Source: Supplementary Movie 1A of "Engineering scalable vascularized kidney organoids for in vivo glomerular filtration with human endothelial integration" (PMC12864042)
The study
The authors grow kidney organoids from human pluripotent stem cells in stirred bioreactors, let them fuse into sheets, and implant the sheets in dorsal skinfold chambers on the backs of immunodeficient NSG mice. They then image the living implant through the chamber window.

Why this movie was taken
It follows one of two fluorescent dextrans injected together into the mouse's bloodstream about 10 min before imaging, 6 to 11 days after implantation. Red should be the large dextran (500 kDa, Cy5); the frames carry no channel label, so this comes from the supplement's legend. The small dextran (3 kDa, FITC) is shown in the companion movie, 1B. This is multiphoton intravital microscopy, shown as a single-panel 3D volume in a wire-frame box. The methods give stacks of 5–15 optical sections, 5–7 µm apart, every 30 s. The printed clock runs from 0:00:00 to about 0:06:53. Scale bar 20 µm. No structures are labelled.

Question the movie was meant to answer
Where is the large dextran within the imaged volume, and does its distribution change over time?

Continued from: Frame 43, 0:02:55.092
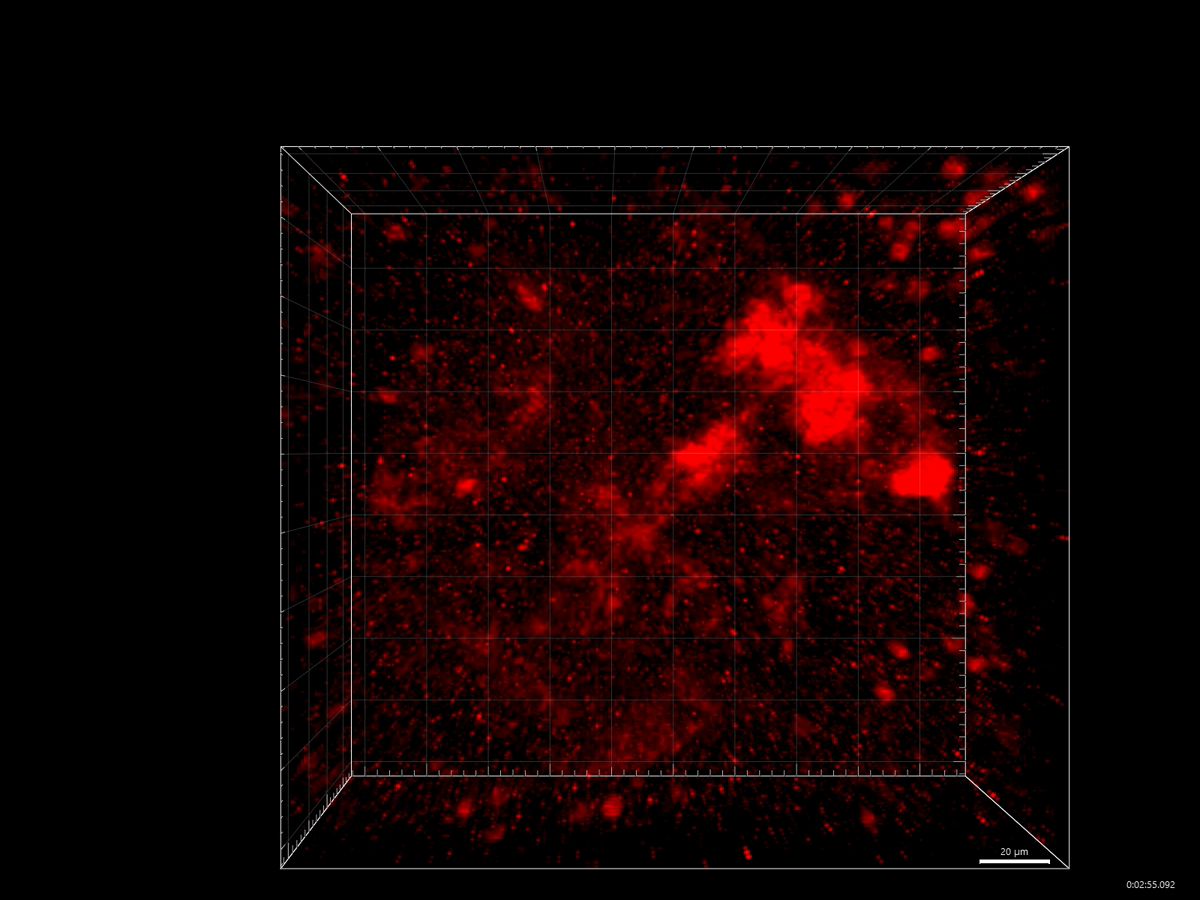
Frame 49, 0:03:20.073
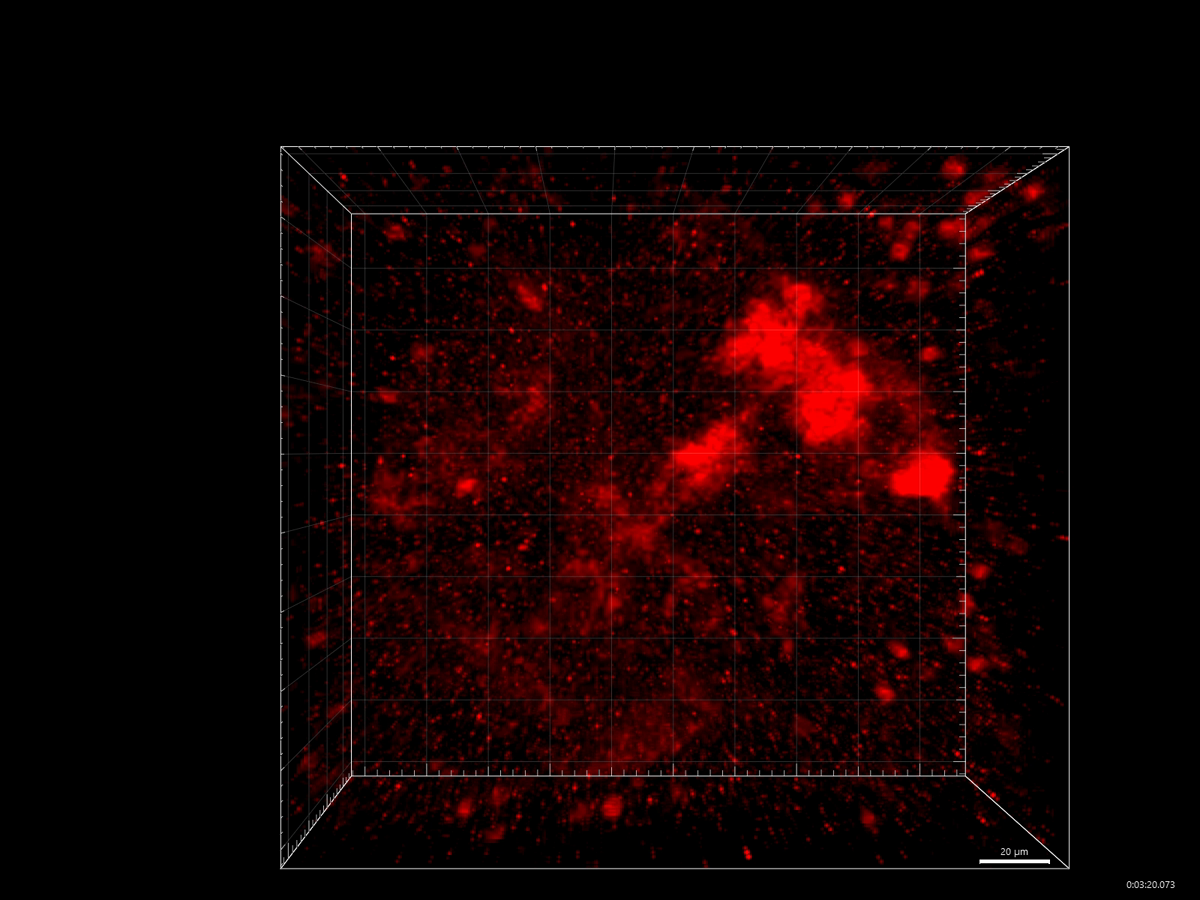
The large dextran shows no visible change over these 25 seconds, but the tissue has not been sampled again. The three bodies, the trail, the rounded spots and even the fine specks all match the previous frame, so the sixth scan is evidently still on display.

The opposite changes in the elongated body's two lobes therefore still rest on a single scan, and their persistence here does not favour plasma and red cells repacking over a tilt or depth shift. The apparent halt in tissue drift is not real evidence of stillness either, and the unchanged dark tissue adds nothing to the case for retention. The next scan should be more informative: if the lobes change again while neighbouring spots keep their shape and brightness, local repacking becomes more likely, whereas matching changes in those spots would point to movement in depth.

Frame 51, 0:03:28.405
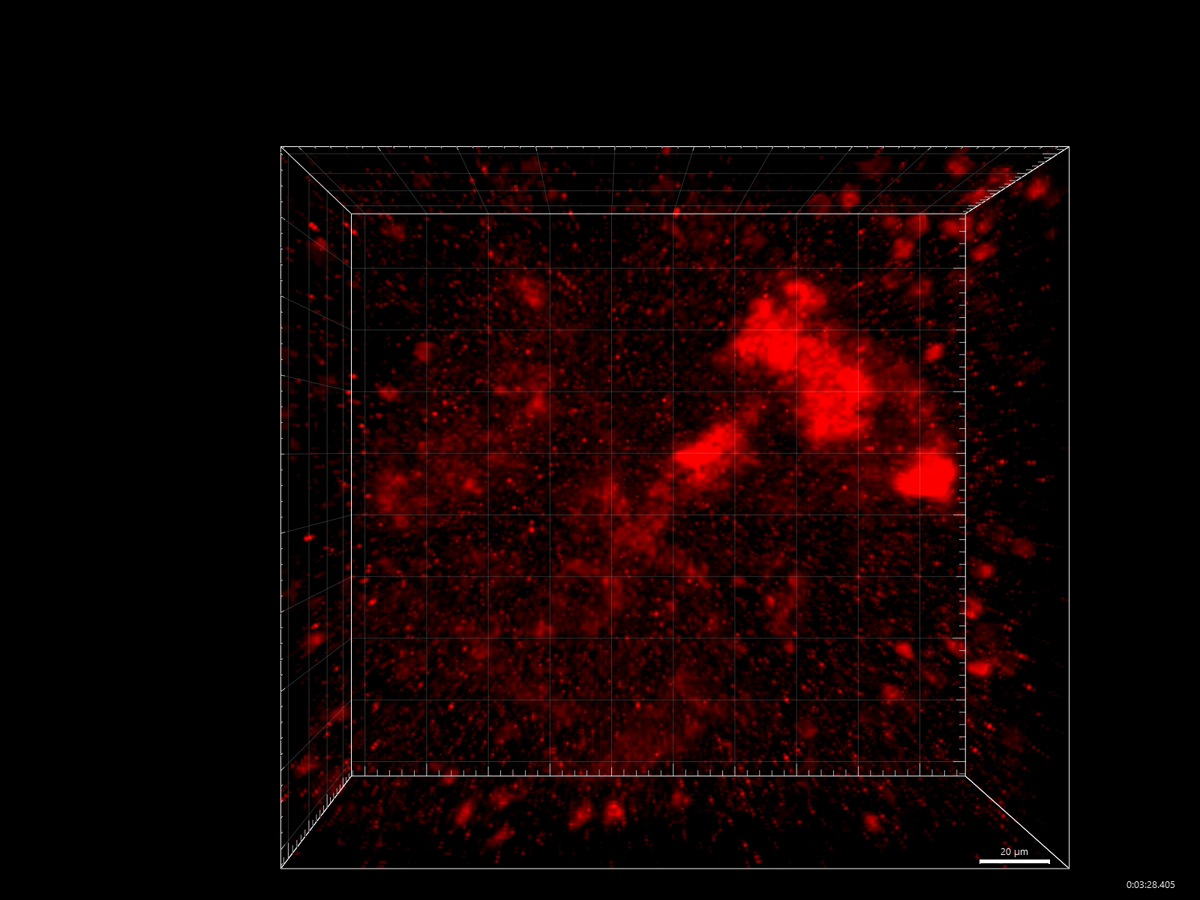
The large dextran stays in the same three bodies in a seventh scan, but both lobes of the elongated body now lose solid signal. The lower lobe gives up most of what it gained in the sixth scan and becomes more granular. The upper lobe keeps a solid patch at its base, yet its outer margin draws in by roughly 3 µm, continuing the thinning seen over earlier scans. The lower lobe's changes could still be red cells and plasma repacking in a wide vessel, but movement in depth gains support, because several rounded spots elsewhere also change, one beyond the trail fading while a pair at the near edge of the volume brightens.

The far compact body and its neighbouring spots shift together by about another 1 µm, while those on the opposite side barely move, so the tissue is probably tilting or deforming as well as drifting. The far body stays solid, and the one beside the trail looks slightly more compact. The trail dims further and no halo spreads, so net leakage is still not evident, nor is flow demonstrated.

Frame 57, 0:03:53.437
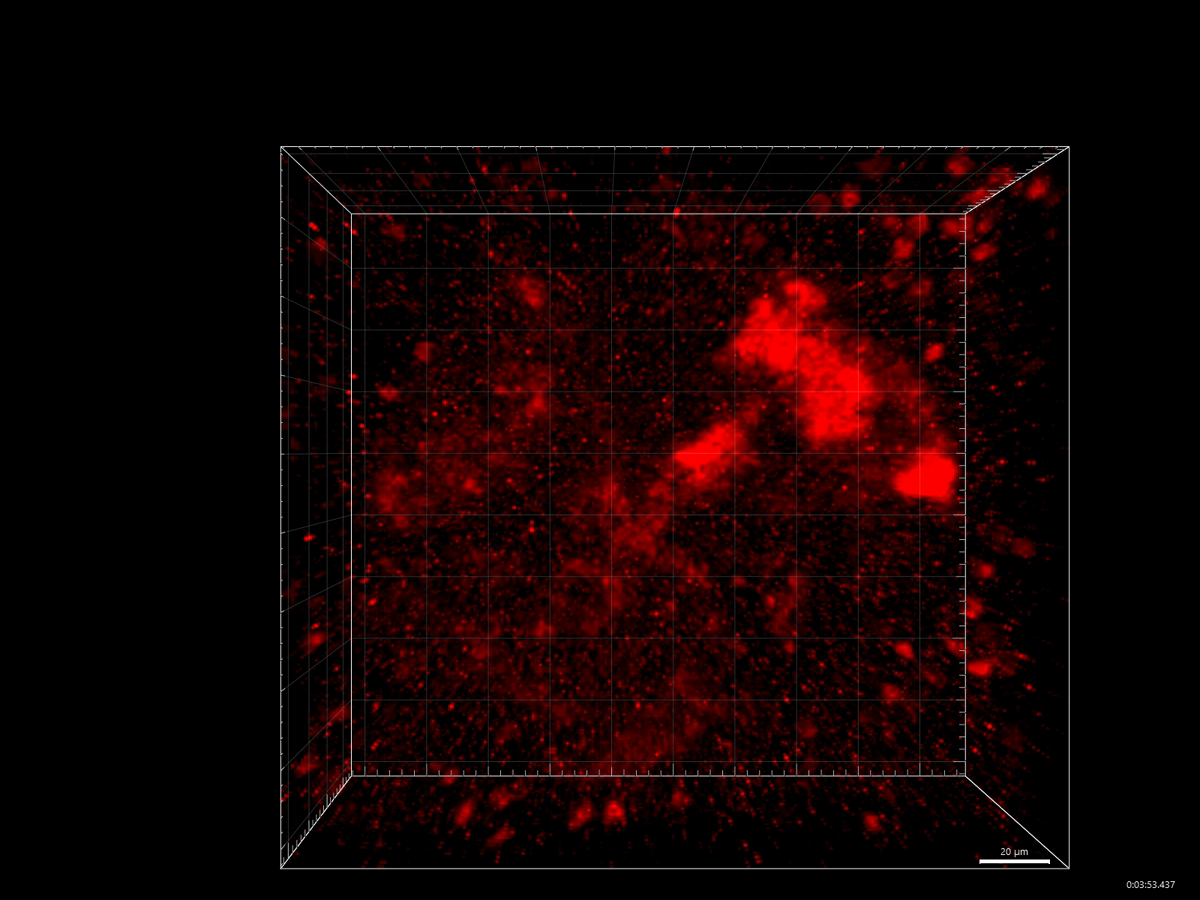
The large dextran shows no visible change over these 25 seconds, because the tissue has not been sampled again. The three bodies, the trail, the rounded spots and the fine specks all match the previous frame, so the seventh scan is evidently still on display.

The latest loss from both lobes of the elongated body, and the accompanying fading and brightening of spots elsewhere, therefore gain no support from persisting here, which neither strengthens movement in depth nor revives repacking of red cells and plasma as the better explanation. The apparent pause in tissue drift and the unchanged dark tissue likewise say nothing new about stillness or retention. With stacks about 30 seconds apart, red cells could cross a perfused capillary segment many times over between samples, so even the new scans would reveal flow only indirectly, while slow build-up of escaped dextran around the bodies should be easier to detect.

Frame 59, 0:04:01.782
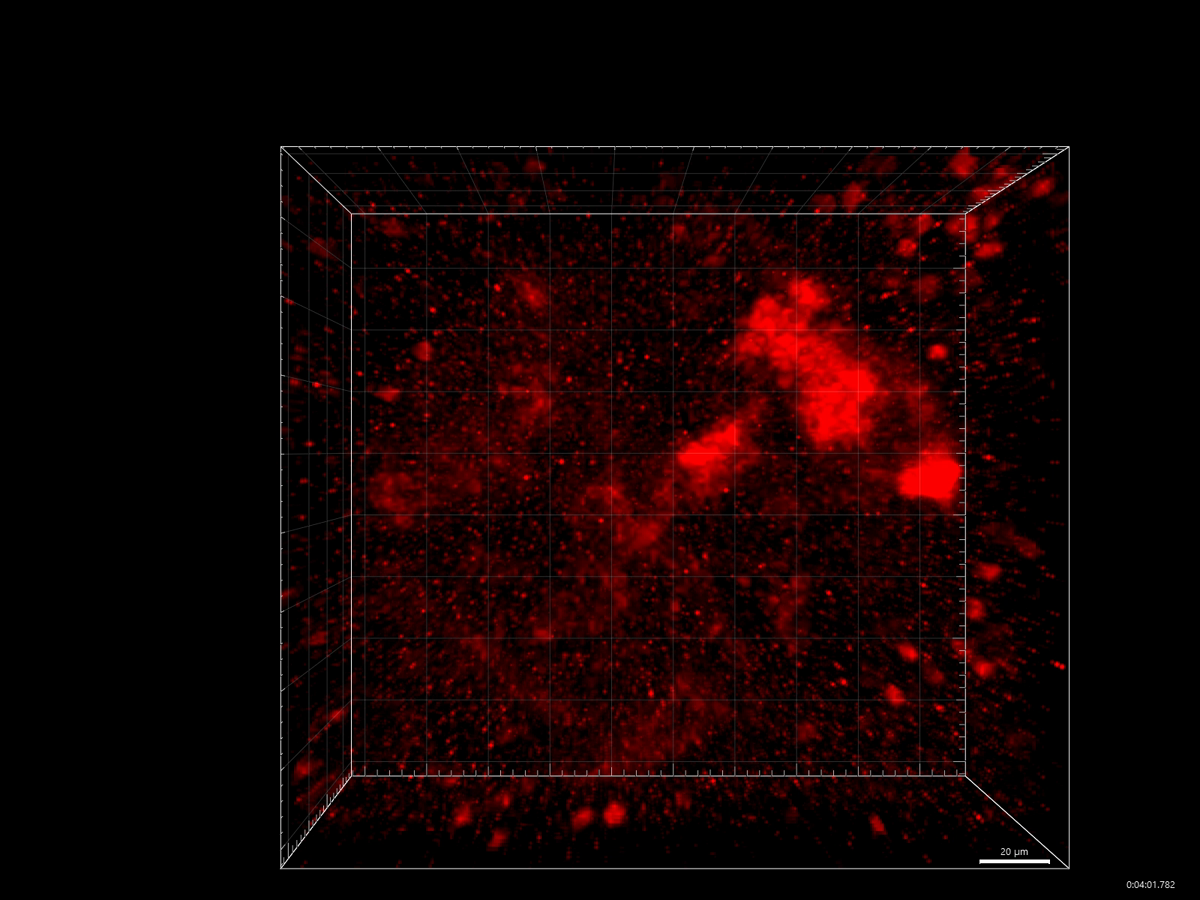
The large dextran stays in the same three bodies in an eighth scan, but the elongated body's upper lobe goes on losing signal. Its solid core shrinks to about half and its outer margin draws in by nearly 2 µm more, while the lower lobe fills a little. The upper lobe has thinned over most scans since the first, so this is a lasting, one-sided loss. Uniform bleaching or washout of plasma tracer would not spare the lower lobe. Red cells packing into one segment could do it, but so could movement in depth: since the first scan, spots near opposite margins of the volume have moved apart by about 3 µm, as tissue rising toward the near side would in perspective.

The far compact body and nearby spots drift another 1 µm or so, while those on the opposite side barely move. The body beside the trail extends its solid core slightly toward the elongated body, without joining it. The trail is now about a third dimmer than at the start and no clear halo spreads, so retention still fits, with flow unproven.

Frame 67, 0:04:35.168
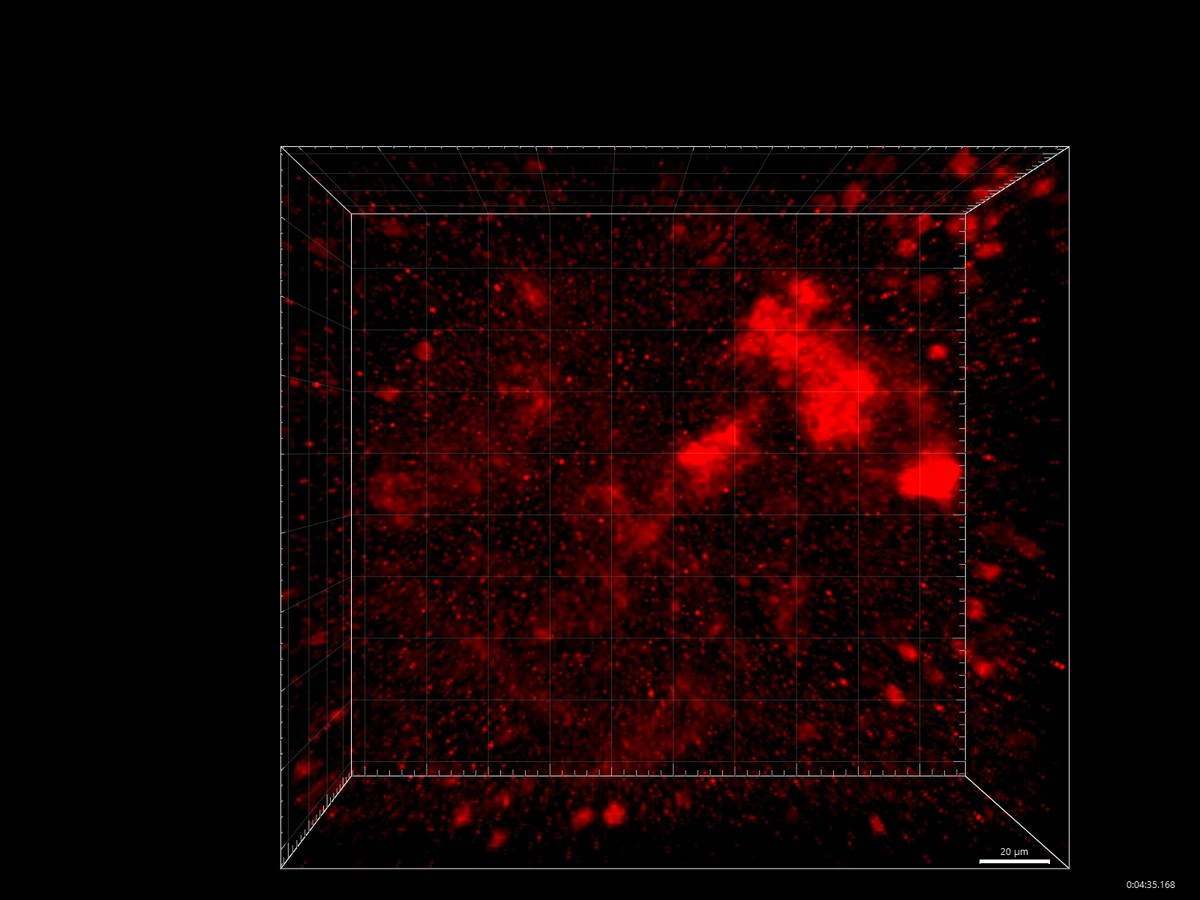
The large dextran shows no visible change over these 33 seconds, because the tissue has not been sampled again. The three bodies, the trail, the rounded spots and the fine specks all match the previous frame, so the eighth scan is evidently still on display. The upper lobe's latest loss therefore gains no support from persisting here, although the thinning before it was seen across separate scans. The pause in drift and the dark tissue add nothing on stillness or retention.

The earlier test for leakage also needs a caution. Even a molecule as large as 500 kDa dextran, if it escaped, could probably diffuse ten micrometres or more between scans, although matrix would slow it. A slow leak might thus appear as a faint general haze instead of a tight halo, and a haze that weak could be lost in the detector noise. Coming scans should be judged on background tissue as well as on the bodies' edges.

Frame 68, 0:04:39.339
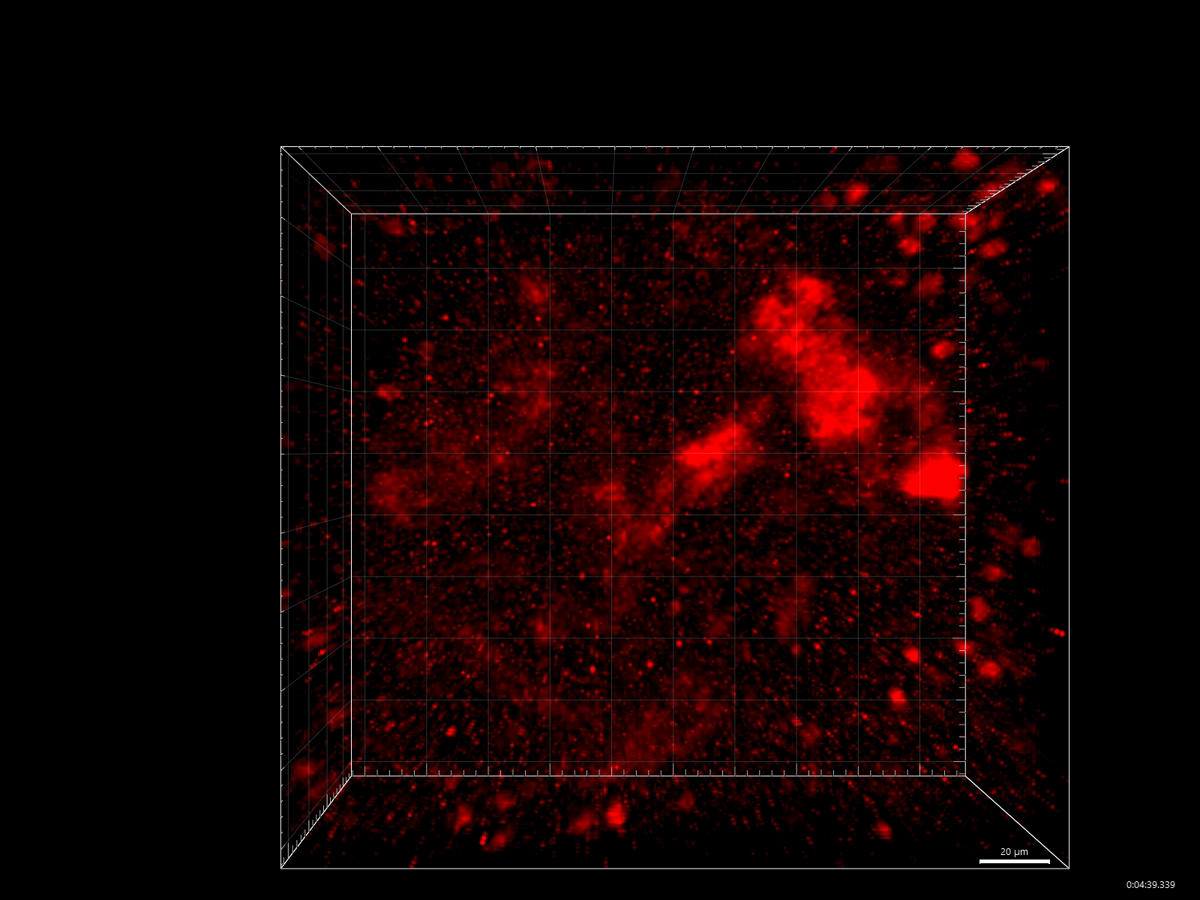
The large dextran stays in the same three bodies in a ninth scan, and the elongated body's upper lobe loses more of its signal. Its outer margin retreats by roughly 7 µm, far more than the drift of its neighbours, and the dark cleft beside its terminal knob opens again. The knob itself does not dim, and the lower lobe keeps a solid outer core with slightly more granular signal elsewhere. Because the cleft recurs in the same place, it may be a real gap between neighbouring vessel segments, blurred in some scans by small depth shifts. Packed red cells excluding plasma from one segment remain possible, but the upper lobe leaving the imaged depth would look the same.

The body beside the trail changes little, while the trail itself fades further. That would suit a vessel passing to another depth better than a growing leak, though slow clearing of escaped tracer cannot be excluded. The far body stays solid as it and nearby spots drift about another 1 µm. The wider background shows no clear rise in haze, so retention still fits, without demonstrating flow.

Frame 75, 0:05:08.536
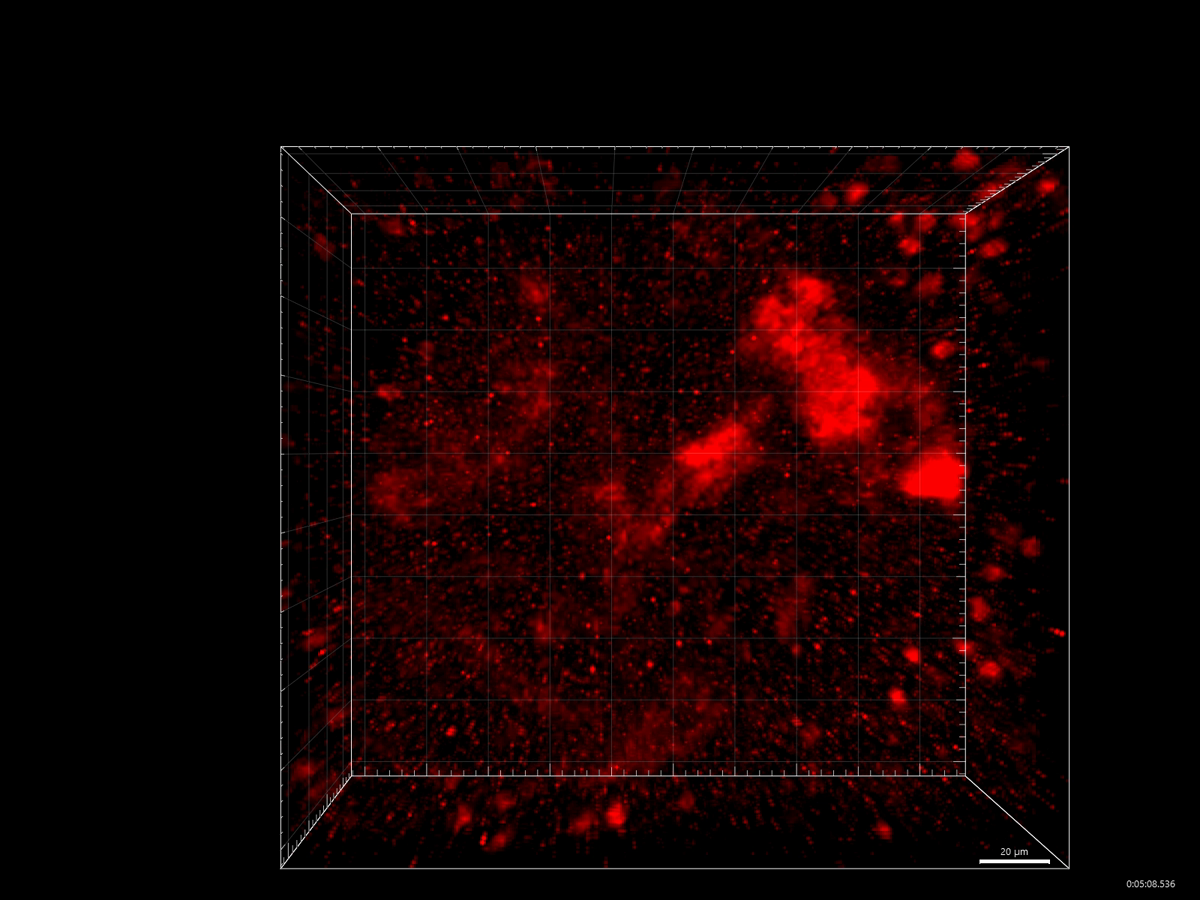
The large dextran shows no visible change over these 29 seconds, because the tissue has not been sampled again. The three bodies, the trail, the rounded spots and the fine specks all match the previous frame, so the ninth scan is evidently still on display. The reopened cleft beside the terminal knob and the upper lobe's latest retreat therefore gain no support from persisting here, and the unchanged background is no further evidence of retention.

Across the nine separate scans, the far compact body has held its signal closely, while the elongated body's upper lobe and the trail have dimmed for good. In zebrafish larvae with an intact glomerular filter, 500 kDa dextran is kept in the vessels for a day (PMC4854397), so vessels fed by the circulation should hold a nearly constant level over a few minutes. The far body behaves that way, but a stagnant pool or tracer taken up by phagocytes would also persist. A loss confined to one lobe and the trail is hard to explain by falling plasma tracer and points to local exclusion of plasma or movement in depth.

